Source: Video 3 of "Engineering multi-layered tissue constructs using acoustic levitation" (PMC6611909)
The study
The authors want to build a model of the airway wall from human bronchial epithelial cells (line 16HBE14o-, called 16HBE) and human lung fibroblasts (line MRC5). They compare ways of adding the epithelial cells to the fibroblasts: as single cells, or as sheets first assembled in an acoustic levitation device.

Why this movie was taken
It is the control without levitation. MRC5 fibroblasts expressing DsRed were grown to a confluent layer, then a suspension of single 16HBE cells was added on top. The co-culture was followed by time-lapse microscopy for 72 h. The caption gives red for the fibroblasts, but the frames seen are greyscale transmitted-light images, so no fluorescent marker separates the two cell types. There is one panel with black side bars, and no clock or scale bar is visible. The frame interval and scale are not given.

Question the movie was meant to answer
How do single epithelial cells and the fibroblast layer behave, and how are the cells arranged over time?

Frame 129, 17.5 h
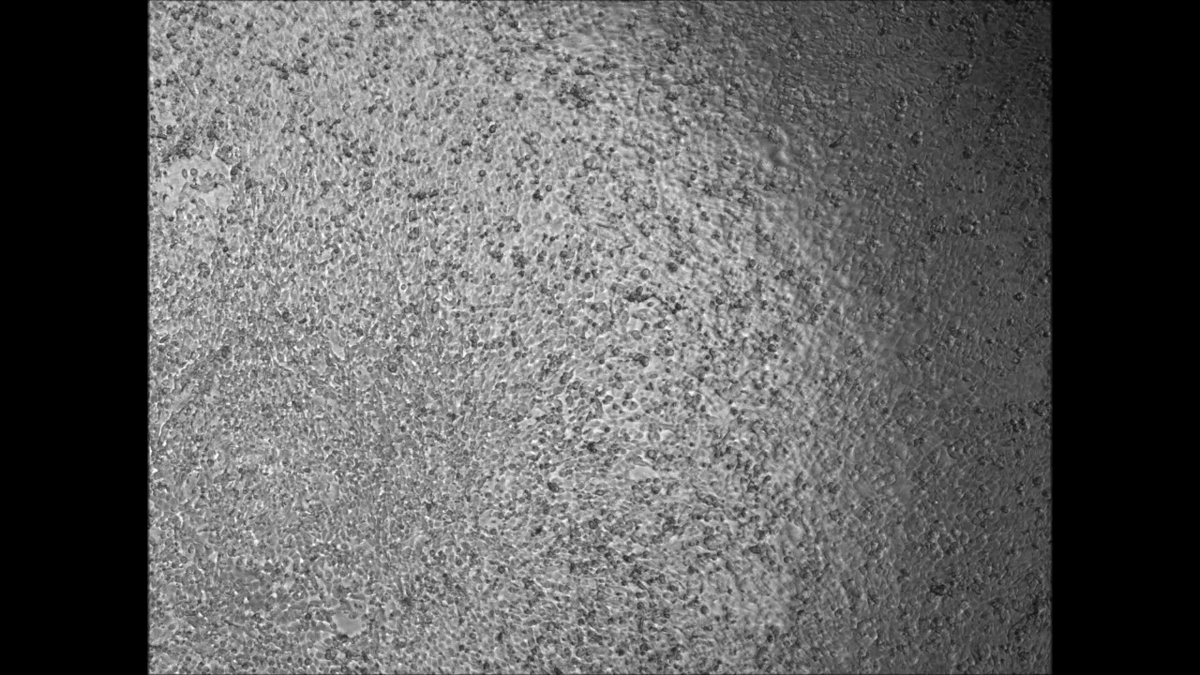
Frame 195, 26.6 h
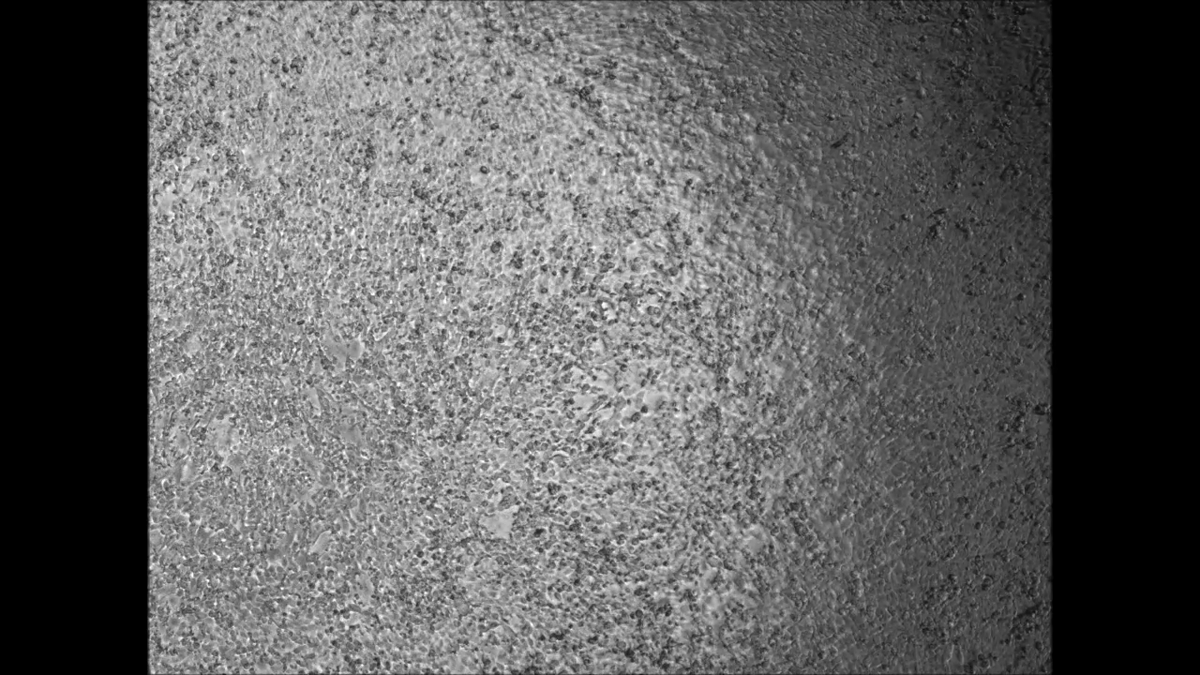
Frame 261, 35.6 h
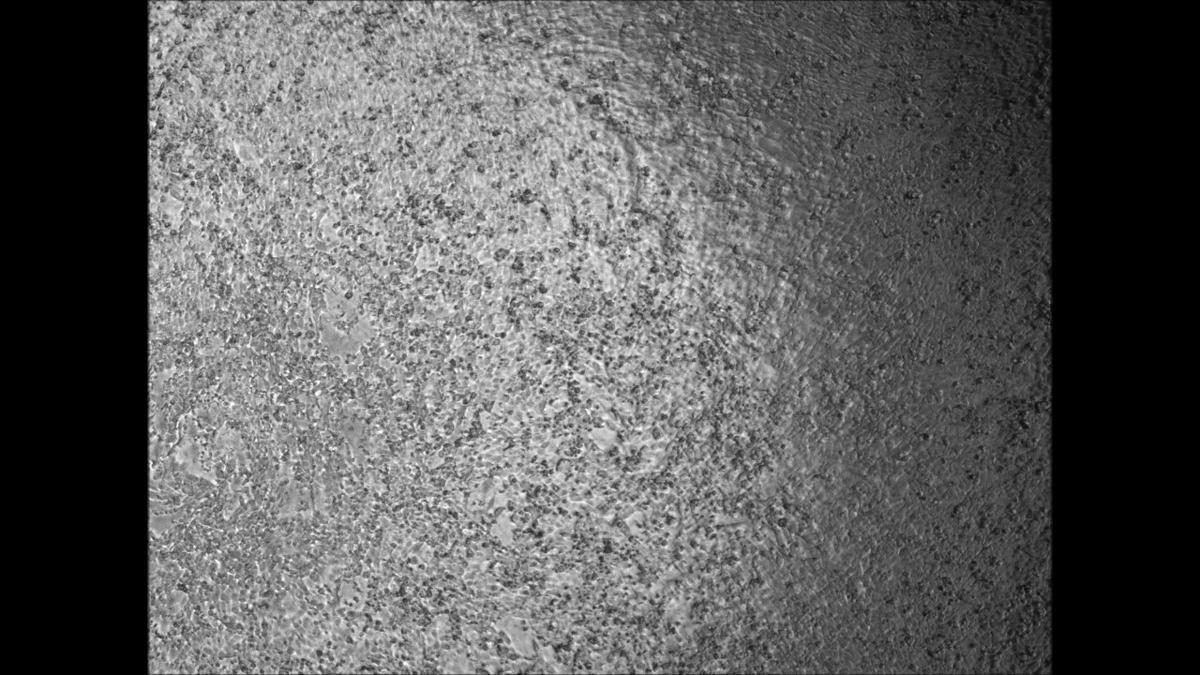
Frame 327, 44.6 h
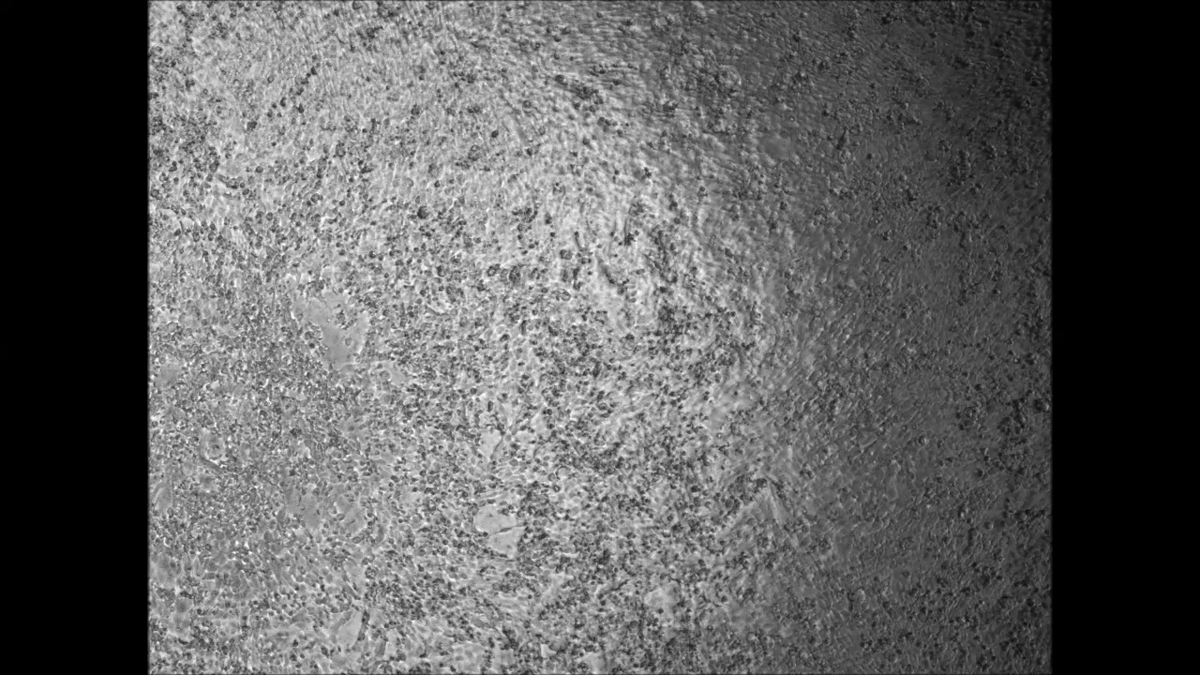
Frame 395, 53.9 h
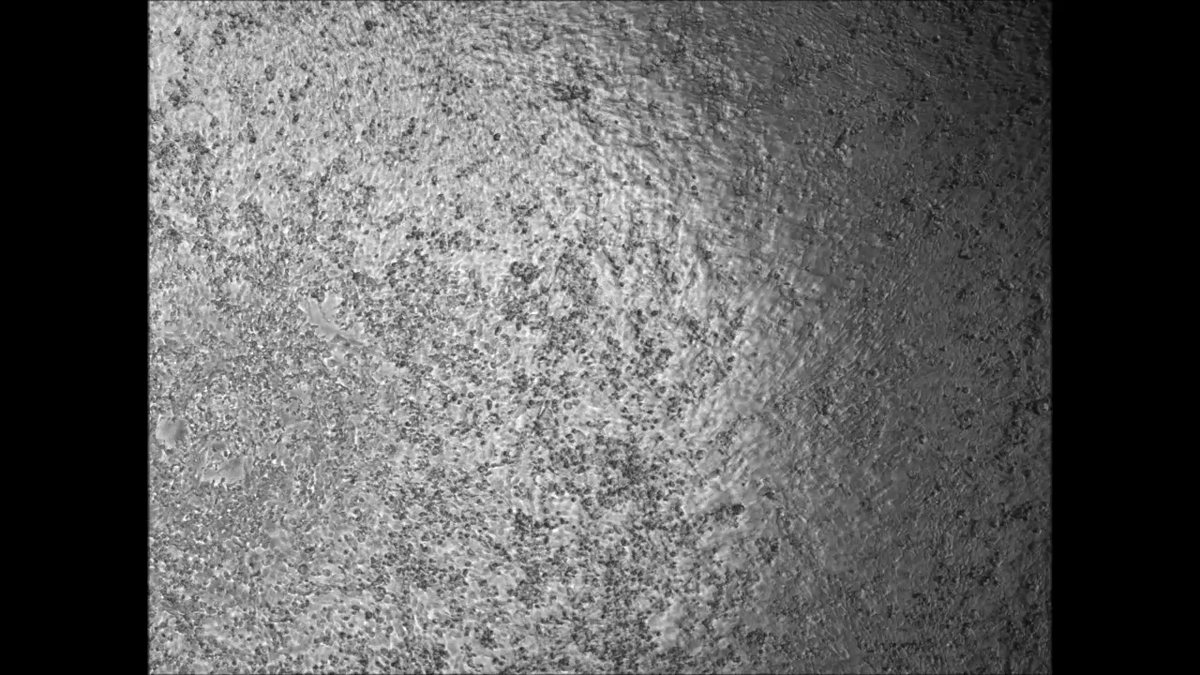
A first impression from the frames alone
The layer becomes collectively mobile after it has covered the surface, and keeps speeding up to 72 h. Seen: little sustained directional motion at 17.5 h, then local co-motion at about 0.2 cell diameters per hour (notes), wide streams by 53.9–63.0 h and about 0.6 in the old swirl region at 70.1 h. Known: many epithelial monolayers slow and jam as they crowd, while bronchial cells can unjam. Inference: crowding does not arrest this co-culture. Possible drivers are fibroblasts moving beneath, contact with fibroblast matrix or secreted factors, or failure to mature junctions. The background gives no reason for acceleration, and the pre-assembled sheet is reported in the notes to slow instead.

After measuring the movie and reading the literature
Crowded airway cells start flowing in streams
In one film of airway cells added singly to a fibroblast layer, the crowded culture lay almost still until about 15 hours, then just under half of the view began to flow in coherent streams that sped up until about 63 hours, while most of the top and right never moved.

The question was whether a co-culture that has covered its surface becomes more mobile instead of settling. In one film, just under half of the field does: 226 of 494 measured windows sped up clearly between 6-18 h and 60-72 h, while 239 of 494 stayed slow. What cannot be tested comes first: the film has no labels, so neither the moving cell type nor the cause can be named, and there is no replicate.

Single 16HBE cells land on confluent fibroblasts and spread within hours. From about 4 to 15 h the layer is near the measurement floor. Motion then appears in the centre at about 18 h, and at the left and lower left, and these areas join by about 37 h. Mean speed rises about fourfold from 6 to 63 h, direction persists from hour to hour, and distant parts of a stream increasingly move together.

Several measurements limit the original claim. The field average stops rising near 63 h. The centre slows after 54 h, and the top middle and right stay at floor level. Only 102 of the 226 windows were still accelerating in the last 6 h. Speed also correlates with image contrast. That is probably not the cause: reducing the moving strip to the contrast of the dark side leaves its measured speed unchanged, and a second flow method and two window sizes give the same course. Dark round cells and other texture move together.

The other two films slow down: the sheet after 12-18 h and the mixed-seeded culture after about 17 h, in both colours. They differ in seeding, density and imaging, so they are contrasts, not controls. Fibroblasts outside the sheet hardly move, which weakens, but does not exclude, fibroblasts carrying the epithelium.

The best reading is a spreading, unjamming-like release of a dense mixed tissue. In the centre it precedes visible gaps by about 30 h; at the left edge an early hole sits at a focus, which favours the free-space rival there. Contact, matrix, secreted signals and junction immaturity are untested.

I found no measurement of these streams in the paper's passages or in Figs 1, 7 and 8. Compressed primary bronchial epithelium gains speed progressively to 72 h (PMC7542457), so the kind of behaviour is known. What is left is its appearance in this mixed culture without a stated trigger. Labelled nuclei in replicate wells, with each cell type alone, would settle it.

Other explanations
1. Fibroblasts move or contract and carry the epithelium (about 20%). For: the paper calls them motile; in Video 1 red and green speeds run in parallel. Against: the fibroblast-only strip in Video 2 is still for 72 h (0.05-0.07); local divergence changes sign. Not excluded under 16HBE cells.

2. Gaps, death or peeling free the layer (about 15%). For: patches reach 4.0% in the centre by 71 h, and an early hole (up to 10%) sits at the left-edge focus, where motion is among the earliest. Against: in the centre patches come about 30 h after motion. The detector is crude and misses patches visible by eye.

3. Contact guidance along fibroblast alignment sets direction: undecided; flow-texture agreement -0.04 to 0.39, no consistent trend.

4. Artefact (under 5%): drift, focus, contrast and window size tested. Residual: the right border of motion lies near the shading edge, and speed correlates with contrast.

5. Only loose surface cells move (under 5%): contradicted by a check, within the limits of an intensity split.

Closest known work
PMC7542457 (opened) is nearest: confluent primary human bronchial epithelium, stationary in control, becomes collectively migratory after compression, with speed rising progressively to 72 h; TGF-beta1-driven motion is back at baseline by 48 h. Same: near-still dense airway layer becoming cooperative and faster over three days. Different: differentiated air-liquid culture, no fibroblasts, applied trigger, junctions shown intact. Left as new: a 16HBE/MRC5 mixed culture doing so with no stated trigger, from foci, in part of one field.
Abstracts only, not opened: PMC7026004 (radiation unjams bronchial epithelium); PMC8919336 (COPD or smoke); PMC12866692 (EGF-induced flocking); PMC9371707 (serum and quiescent keratinocytes).
No exact precedent was seen in eight searches of openly licensed titles and abstracts.

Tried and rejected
First smooth-patch threshold found nothing, including patches visible by eye; that null was discarded and redone. One radial wave from the centre: rejected, onset is later out to about 250 px but earlier again beyond, because of other foci. Early density as predictor: no correlation. Flow along texture axis: inconsistent. Contrast as the cause of the speed map: correlated, but degrading the moving strip to the dark side's contrast left its speed unchanged. Automatic cell size of 3.4-4.4 px was smaller than cells seen by eye, so 6.5 px was used. 'Whole field still accelerating at 72 h': rejected.

